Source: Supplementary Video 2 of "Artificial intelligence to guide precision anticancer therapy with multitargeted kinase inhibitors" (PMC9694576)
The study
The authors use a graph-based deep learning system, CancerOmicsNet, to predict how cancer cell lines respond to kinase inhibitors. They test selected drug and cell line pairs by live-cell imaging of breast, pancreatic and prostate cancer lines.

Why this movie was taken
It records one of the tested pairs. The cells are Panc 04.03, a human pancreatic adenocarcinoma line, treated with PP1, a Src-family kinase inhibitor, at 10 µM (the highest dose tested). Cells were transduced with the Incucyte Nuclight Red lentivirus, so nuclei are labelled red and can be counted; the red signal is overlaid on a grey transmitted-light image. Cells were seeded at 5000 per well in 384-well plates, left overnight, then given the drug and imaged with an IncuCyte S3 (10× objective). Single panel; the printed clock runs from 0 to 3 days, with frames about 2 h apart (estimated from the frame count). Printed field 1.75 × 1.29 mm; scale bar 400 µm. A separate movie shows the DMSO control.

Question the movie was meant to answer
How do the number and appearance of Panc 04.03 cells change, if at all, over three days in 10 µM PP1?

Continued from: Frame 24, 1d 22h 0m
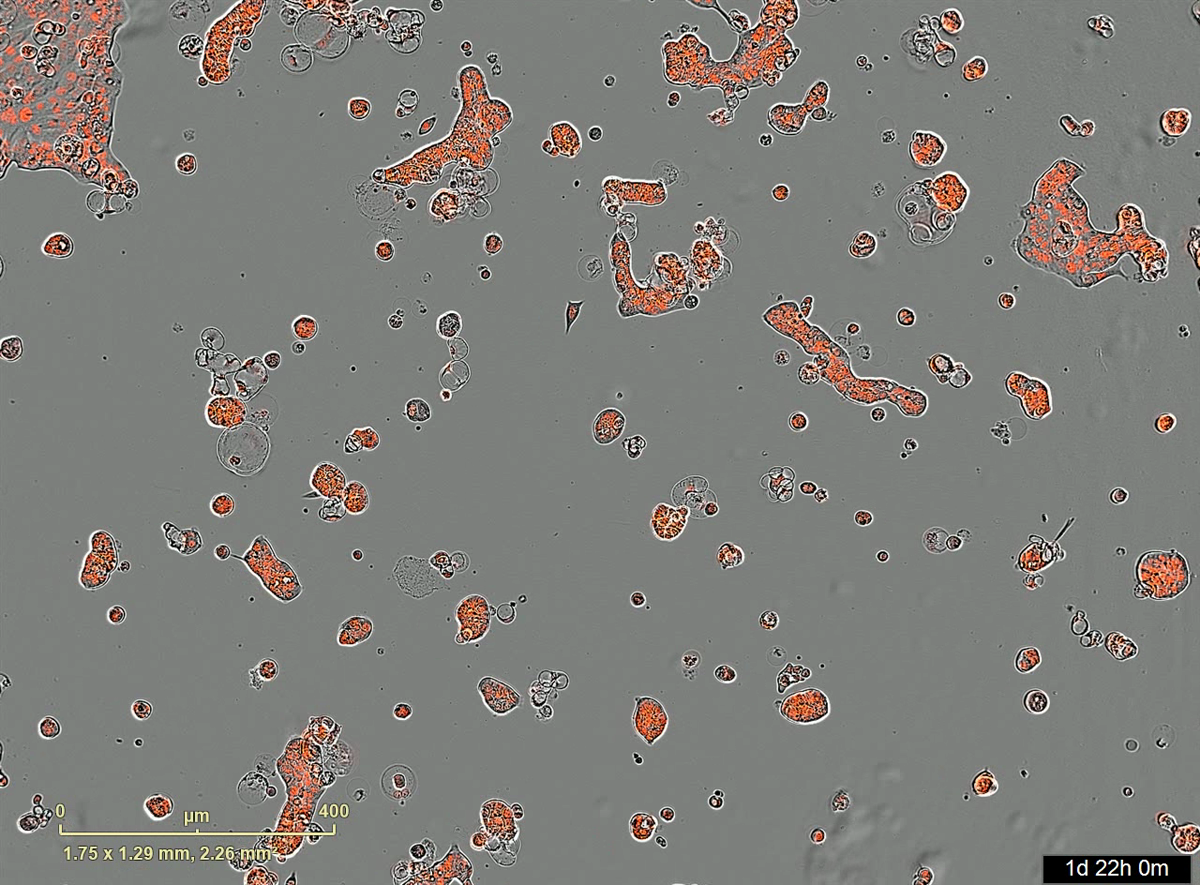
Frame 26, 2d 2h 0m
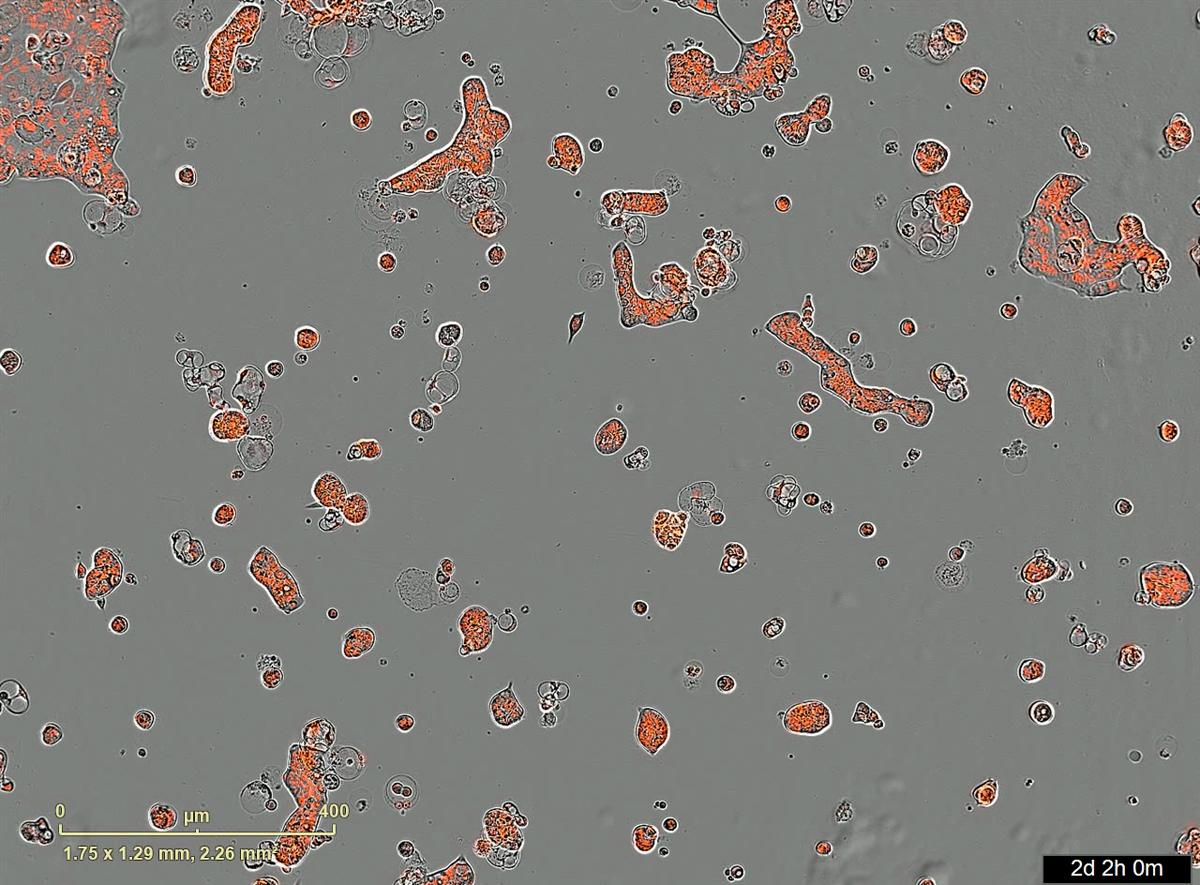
Panc 04.03 cells are losing their stretched attachments under PP1, while the island cores stay anchored. The long-footed cell's process thins by 2d 0h and is gone by 2d 2h; the cell rounds up, leaving a small remnant where the foot was. The process probably broke under tension while its tip still gripped the substrate. The tethered lower-field island also loses its thread again, yet becomes squarer and its round neighbour stays put, so the link was not what held either in place. A rounded body leaves the flank of the elbow-shaped island, now long and sausage-like, whose edge then smooths.

Protrusion persists too: an oval lower-field island grows a pointed spike by 2d 2h.

The swollen bodies are failing fastest. The large clear one left of centre shrinks abruptly after 2d 0h, and a smaller one left of the long-footed cell turns coarsely granular. Membrane rupture or fluid loss would explain both. No division is resolved, and most labelled cells persist.

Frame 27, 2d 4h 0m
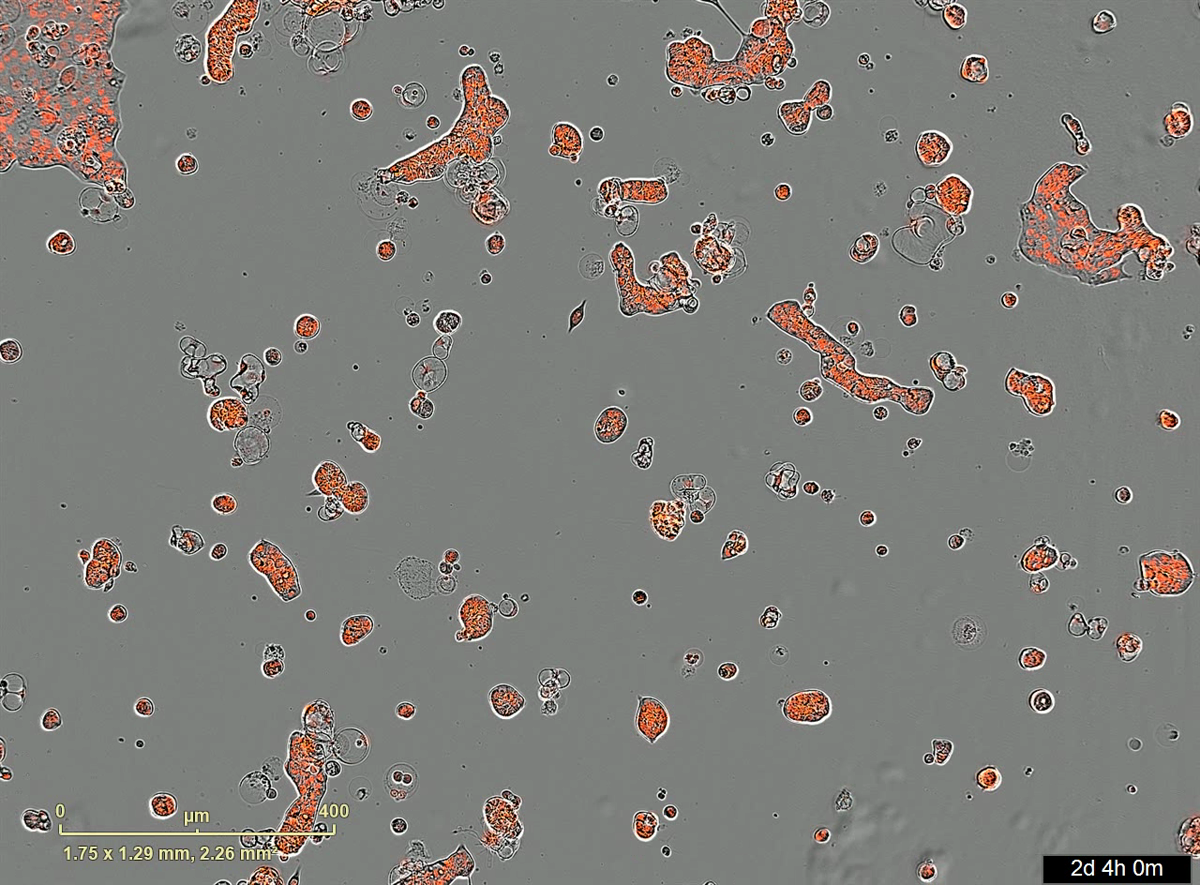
The swollen, injured material beside Panc 04.03 islands keeps breaking down, while the labelled islands stay largely anchored. Next to the pentagonal island, the multi-chambered group loses most of its partitions and becomes one large, thin-walled, nearly empty envelope with small bodies at its rim. Fusion or rupture of neighbouring blebs or vacuoles, followed by fluid entry through failing membranes, would explain this. The pentagonal island itself keeps its shape, so the damage does not visibly spread to it. In the lower field, a granular ghost drifts away from its small round neighbour, confirming how weakly such remains are held, and a clear body on the left crumples.

Adhesion still changes locally. The oval island that had just grown a spike withdraws it and rounds off, while the island near the field's edge regains corners. The cell that had become binucleate by 18 h, round since 1d 12h, turns two-lobed. Its label is bright mainly in one lobe, so a large bleb fits better than equal cytokinesis, though separate daughters would be needed to decide. Most labelled cells persist without clear growth.

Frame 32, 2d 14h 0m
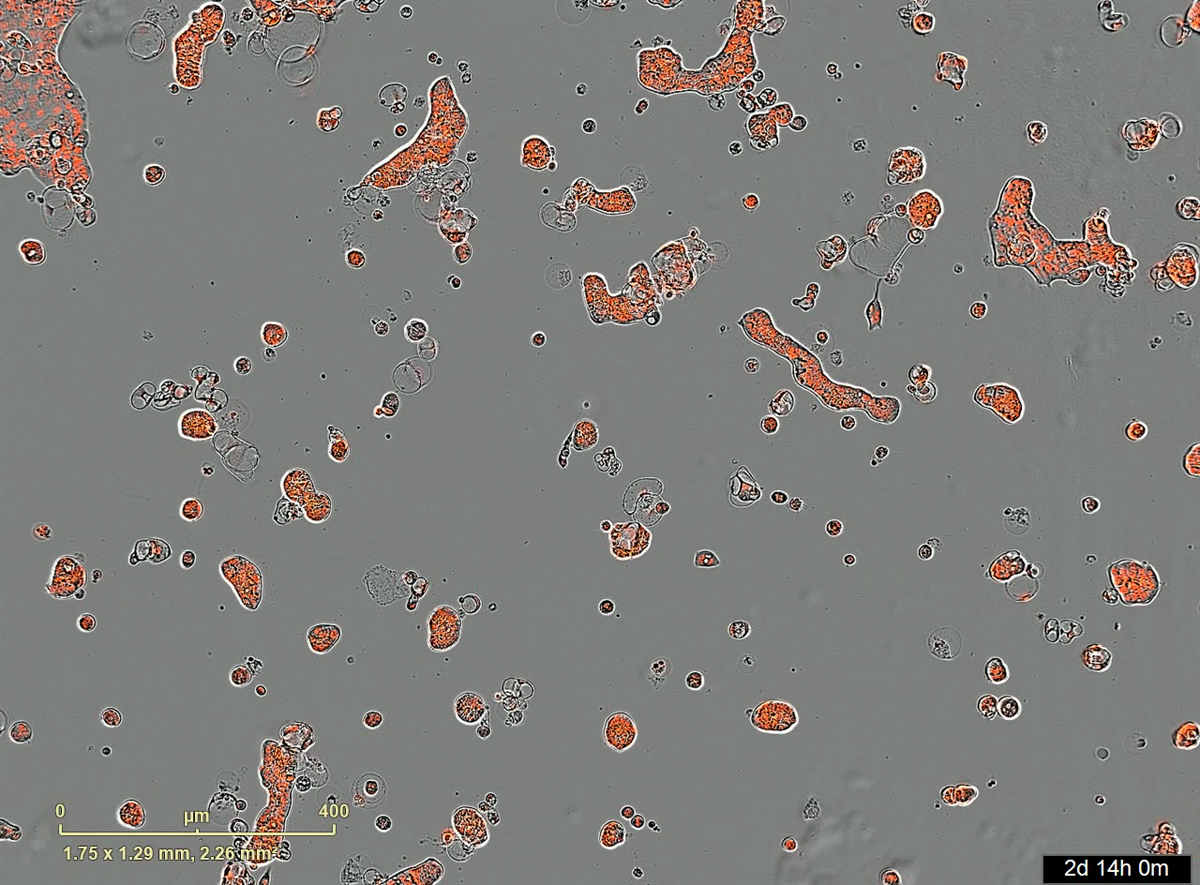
The sheets that had held out longest in PP1 now contract too, so the loss of spreading is no longer confined to small islands. The large right-hand island, steady near 26,000 square micrometres since the first day, loses about a fifth of its area from 2d 4h to 2d 14h: its pointed upper arm becomes blunt and bright-edged and its sheet narrows around the bay. The sheet at the field's edge smooths its ragged border by 2d 14h, and the pentagonal island rounds. Weakening edge adhesions under persistent actomyosin tension would explain this; the denser label follows compaction, not growth.

Detachment can be quick: the upper island's taut thread vanishes and a central spindle rounds up, both after 2d 12h. Yet the cell that had turned two-lobed beside the long, sausage-like island is one round cell again by 2d 6h, so no division was completed. It becomes angular by 2d 10h, then a spindle whose process reaches the empty envelope, with label still in two masses: a binucleate cell can survive and polarise for two days.

One round, labelled lower-field cell becomes a short row of labelled bodies, possibly dividing or fragmenting. Most labelled islands persist.

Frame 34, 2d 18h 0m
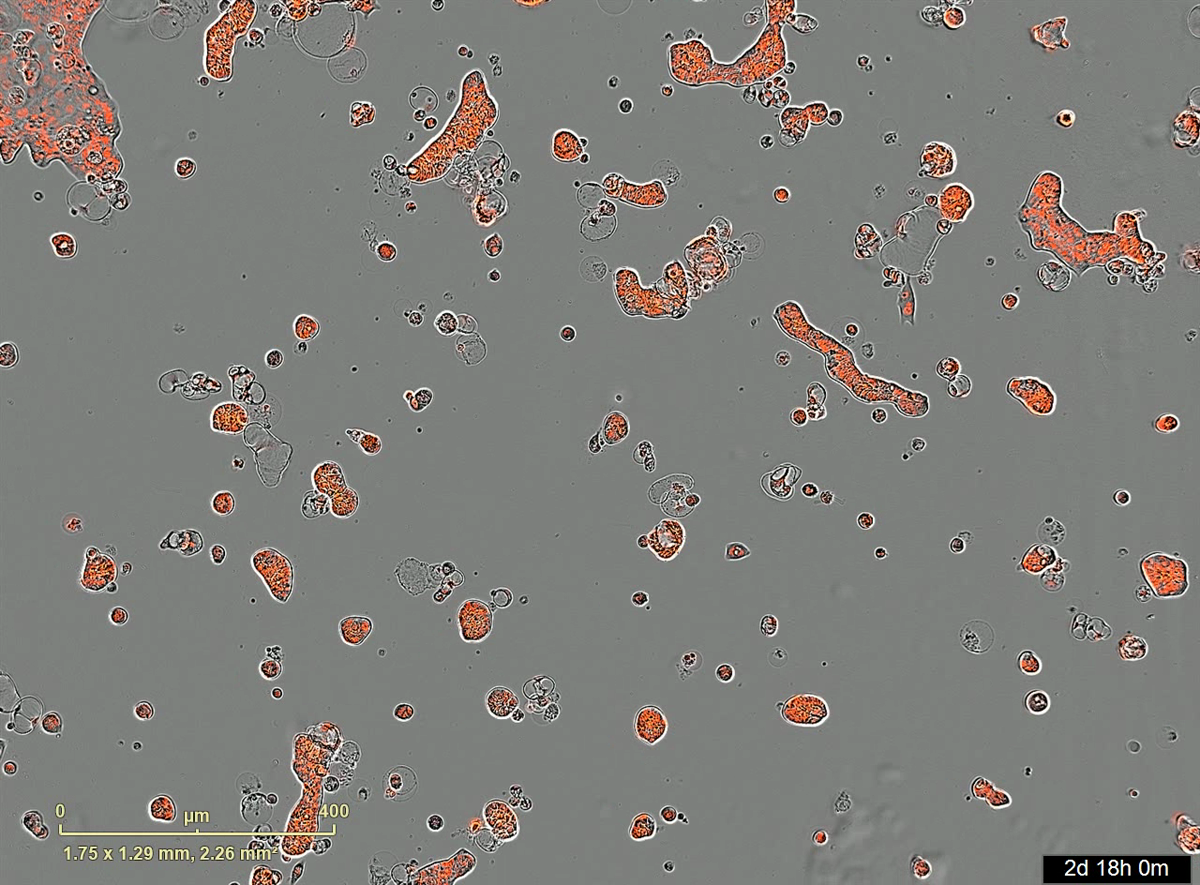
Adhesion and contraction remain locally balanced in Panc 04.03 cells under PP1, and rebuilding is still possible this late. The spindle cell below the empty envelope broadens by 2d 16h, then fills much of its thin process, so its body now reaches nearly to the envelope. Actin-driven spreading along an anchored process would explain this. The rounded island near the right edge regains corners, probably through new edge adhesions. Against this, the upper island withdraws its thin lower tip.

Weakly held material moves faster. By 2d 16h a clear, swollen body lies beside the large right-hand island, probably one that had been resting on it. A loose labelled cell that had drifted against a lower-field round cell moves on by about 180 micrometres within two hours and is gone by 2d 18h, so labelled cells can float free and not every disappearance is fresh death. The clear group beside a left-hand labelled island loses partitions, while the bubble on a lower right cell collapses, fitting further membrane failure.

The short row of labelled bodies becomes a joined dumbbell, so completed division remains unproven. Most labelled islands persist.

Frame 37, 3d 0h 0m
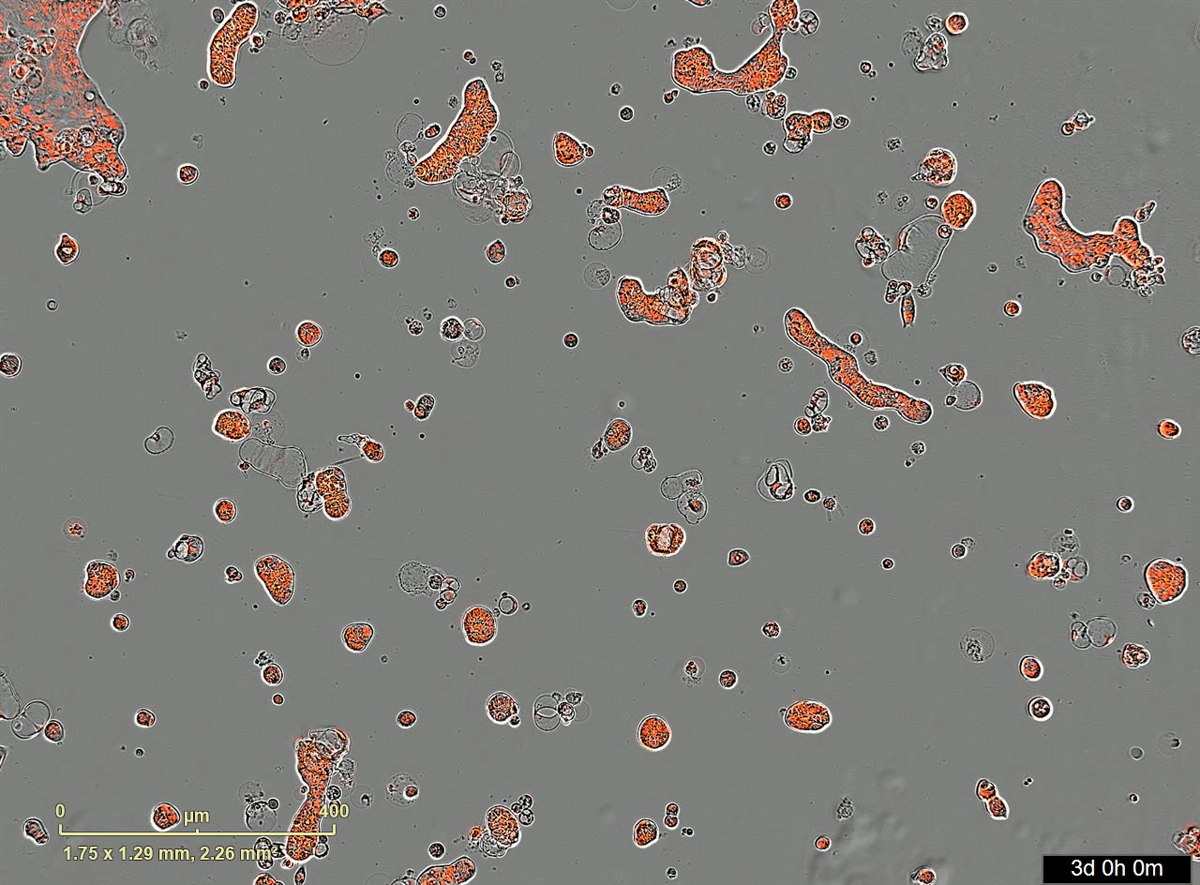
Panc 04.03 cells end three days in PP1 more contracted than they began, with labelled island cores still attached. The large right-hand island smooths its pointed lower margin, while the island near the right edge rounds again, so its recovered corners were temporary. The spindle below the empty envelope draws in its lower foot and narrows. Actomyosin tension overcoming edge adhesions would explain all three.

Weakly held material turns over faster. A labelled cluster below the curved upper island swings outward and blurs at 2d 22h, probably lifting from the substrate, but is sharp again by 3d. A loose, angular labelled body at upper right drifts about 50 micrometres every two hours and leaves the field after 2d 22h; it had already lost its hold. The left-hand swollen envelope widens and folds.

The lower-right dumbbell now has two distinct labelled bodies in contact; late division is possible, fragmentation not excluded.

Overall, cells cover about 17% of the field against 20% at the start, and labelled area ends near its starting value. The DMSO control instead reaches almost full cover by 1d 16h. PP1-treated cells therefore show little or no net growth, lasting contraction and some death or detachment, without mass killing.

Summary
Panc 04.03 islands keep their shape through a balance: integrin adhesions and actin protrusion hold edges outward, cadherin junctions join cells, and actomyosin pulls inward. Src-family kinases normally help turn over adhesions and junctions, and PP1 should weaken that input.

For about 16 h in PP1, cells kept spreading. Rounded clumps flattened into angular islands and a gap in a large sheet, open at 0d 6h, was sealed by 0d 20h. At least two cells seemed to cleave (0d 8h and 0d 14h), but the halves became one cell again within 2 h. The second re-spread by 0d 18h with two nuclei where there had been one. From about 18 h contraction gained ground: processes shortened or broke and small islands became smooth and compact, some losing half their area by about 1d 2h and others by 2d 2h. Some corners and spikes regrew, so protrusion was not abolished. The broad sheets lasted longest; the large right-hand island held near 26,000 square micrometres until 2d 4h, then fell by about a quarter by 3d. Most labelled islands ended rounded or sausage-shaped, but coherent and attached.

Meanwhile clear, swollen bodies beside the islands enlarged, shifted, ruptured or crumpled, which suggests continuing local injury. Some loose labelled cells drifted away.

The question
Both number and appearance differ from untreated growth. In PP1, cell-covered area was about 20% of the field at 0h, 21% at 0d 16h and 17% at 3d, and labelled area rose by about a quarter and then fell back near its start. In the DMSO movie, cover rose from about 15% to 97% by 1d 16h and labelled area about eightfold by 3d, although sheets also moved in from outside that field. PP1 at 10 µM is therefore associated with a strong block of net growth and spreading, with some death or detachment but no mass killing. Nuclei pack too tightly in late islands for exact counts, one field per condition was compared, and PP1 may act through other kinases, so the effect is not proof of a Src-specific mechanism.

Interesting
1. Cells can start to divide and fail to finish. Two cleaving cells became single again, and one clearly carried two nuclei and survived beyond two days. FAK-Src signalling controls abscission in fibroblasts (PMC5058720), so PP1 may block growth partly at cytokinesis; loss of adhesion could do the same. Multinucleate cells also occur in the DMSO control, so the rate matters. I am fairly sure of the events, not of the cause. Label membranes and midbodies, image every 5 min, and score binucleation with and without PP1 and after washout.

2. Compaction is late, cohesive and slowest in broad sheets, whereas control islands spread and merge. Src inhibition may weaken edge adhesions or strengthen cadherin junctions; another Src inhibitor restores E-cadherin in sensitive pancreatic cancer lines (PMC6383685). The timing is clear; the cause is a guess. Follow phospho-Src, paxillin and E-cadherin, add a myosin inhibitor, and use patterned islands of set sizes.

3. Clear, multi-chambered bodies swell, lose partitions and collapse next to intact islands. They could be giant blebs, dying vacuolated cells or fluid-filled lumens. Some exist at 0h, and similar bodies occur in DMSO, so PP1 is not their only cause. Dextran uptake, a membrane dye, propidium iodide and a caspase reporter would separate these.

